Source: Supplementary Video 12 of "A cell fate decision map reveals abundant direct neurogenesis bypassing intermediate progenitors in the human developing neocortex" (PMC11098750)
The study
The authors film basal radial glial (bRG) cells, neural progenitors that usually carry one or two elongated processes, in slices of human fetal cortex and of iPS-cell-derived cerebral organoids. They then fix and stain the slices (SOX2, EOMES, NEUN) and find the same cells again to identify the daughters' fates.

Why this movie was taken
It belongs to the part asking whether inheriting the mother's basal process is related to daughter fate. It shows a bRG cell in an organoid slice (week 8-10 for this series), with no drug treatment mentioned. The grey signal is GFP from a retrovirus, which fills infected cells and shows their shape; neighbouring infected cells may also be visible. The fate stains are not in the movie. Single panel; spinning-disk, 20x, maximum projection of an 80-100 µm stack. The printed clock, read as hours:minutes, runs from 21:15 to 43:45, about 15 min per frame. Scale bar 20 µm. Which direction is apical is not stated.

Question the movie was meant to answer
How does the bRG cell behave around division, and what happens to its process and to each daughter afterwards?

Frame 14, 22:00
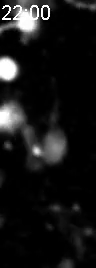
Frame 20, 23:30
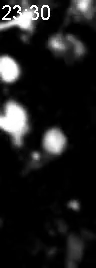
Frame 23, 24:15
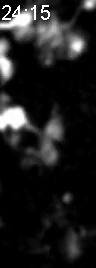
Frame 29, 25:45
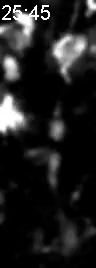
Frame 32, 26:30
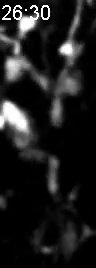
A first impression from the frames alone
A process repeatedly disappears and returns at one pole, then predicts the direction of translocation ten hours after division. Seen: the mother's fibre is visible until about 23:15 and undetectable in the sphere at 23:30-23:45. By 24:15 one daughter already has a process at that pole, and at 25:00 a strand follows nearly the mother's old path. No process is detectable around 27:00-28:15. It returns faintly from 28:30, clearly at 30:45, and flickers at 32:00-33:45. It lengthens at 34:15, just before the soma moves about 33 µm along it. Known: radial fibres can become extremely thin in M phase and later refill. Inference: either a GFP-poor fibre persists, or a polarity cue re-selects the same pole. Both would mean that scoring process inheritance at one time point can misclassify a daughter.

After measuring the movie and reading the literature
Faint process dims at division, reappears afterwards
In one filmed human neural progenitor the thin process fades from view at division, reappears on the same side of one daughter and then flickers as that daughter rounds and stretches; the fading at division is already well known and the rest, seen in one cell, looks like ordinary migration.

What cannot be tested here comes first: whether one fibre persists, or a cue re-selects the pole, needs raw z-stacks, a membrane label or a laser cut. In this projection 31-49% of pixels are black-clipped, so 'absent' means below display black. Everything after division rests on one daughter.

The cell is the bRG of Fig. 5b. Its fine upper process shortens from about 32 to 15 µm as the soma rounds and falls to 2-6 grey levels in the sphere of 23:30-23:45, against 20-38 before. The daughters are apart at 24:00, and by 24:15-24:45 the upper one carries a process at the same pole, contrast 33-66. This is real and known: human radial glia, including in organoids, keep a fibre that becomes nearly undetectable in M phase and refills in one daughter (PMC5290330). Of two other movies measured, Video 14 repeats it (about 30 to 1.6, then recovery) and Video 11 does not: a faint thread stays and brightens before division.

After division the upper daughter advances about 15 µm toward that pole, then pauses. During 27:00-28:15 no process shows, even in an aligned mean of six frames, though single-frame values range from 3 to 16. It is strong at 29:30, low at 29:45-30:15, and present from 30:30 with dips. The soma travels about 25 µm between 34:15 and 35:15 before meeting a bright neighbour, where tracking fails. The reported 33 µm is unverified.

Process contrast rises when the soma is elongated (rho 0.79, partly geometric) and falls when it is compact and bright (-0.71), which argues against simple focus loss or bleaching. The simplest reading, inferred, is a migrating cell, EOMES-positive by the paper's stain, that shortens and extends a leading process.

Several results go against the stronger claim. The process is brightest 3.5 h before the move and weaker at its start; it is present through most of the pause; the cell once shifts about 5 µm the other way; and the opposite pole reaches 19 in some frames. So 2 of 2 forward moves went to the process side, but it does not predict when. The long strand at 25:00 is clear in one frame and merges with a neighbour.

The misclassification warning is reasonable in general, but the paper used live imaging and the passages read do not show one-time-point scoring. The Fig. 5b panel labelled 27:45 matches movie clock 25:45 by eye; at true 27:45 no process is visible. This looks like a label slip and leaves the inheritance call intact. What remains new is small: one daughter's flicker.

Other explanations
1. One GFP-poor fibre persists throughout, including 27:00-28:15. For: same pole, fast recovery. Against: nothing in the six-frame aligned mean, though clipping weakens this. Untested. About 20% for the whole period.
2. Complete retraction, then a remembered polarity cue re-selects the pole. For: nothing visible in the gap. Against: same-pole return is also expected from neighbouring fibres, tissue alignment or persistent migration; 1 of 1 daughter only. Untested. About 10-15%.
3. The strand belongs to the neighbour ahead. For: at frame 26 it merges with the neighbour's tail, and in 61-68 process and soma run into the bright cell. Against: the short taper is continuous with the soma in frames 23-29 and 48-60, where the neighbour is mostly separate. Likely for part of the 25:00 strand, unlikely for the taper.
4. Focus, display scaling or bleaching. For: hard black clip. Against: soma peak stays 130-190 and is highest when the process is dim. About 10% as sole cause.

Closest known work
PMC5290330 (opened, passages read): human radial glia keep the fibre through M phase but it thins and 'sometimes became nearly undetectable except for intermittent varicosities'; in organoids it thickens again with one daughter while the other regrows one. Same: mitotic dimming and recovery. It also shows that human neuroepithelial cells truly retract and regrow, often at a different position. Differs: apical radial glia and NE cells. What is left as new is only the later gap and flicker in one IP daughter (1 of 1), whose mechanism is untested. PMC11098750 (source, opened, passages read): scores this cell's inheritance and reports regrowth in other daughters. PMC4231986 (not opened, abstract): migrating neurons extend and retract processes before resuming radial migration; related to the later phase, different cell type.

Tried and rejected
Contiguous-length tracing at a low threshold was unreliable in crowded frames because the path jumped to neighbours (35-38 µm values), so corridor contrast and aligned means were used. Soma area as a readout of elongation was not relied on. Tracking after frame 67 failed because the cell meets the bright neighbour, which fragments at 36:45. No frame duplication beyond the opening held image. In Video 11 no separate noise control was measured, so contrasts of 9-20 there are supported only by eye; Video 14's 19-20 values at frames 46-47 may include the neighbour. Of four literature searches, none returned a closer paper than PMC5290330.

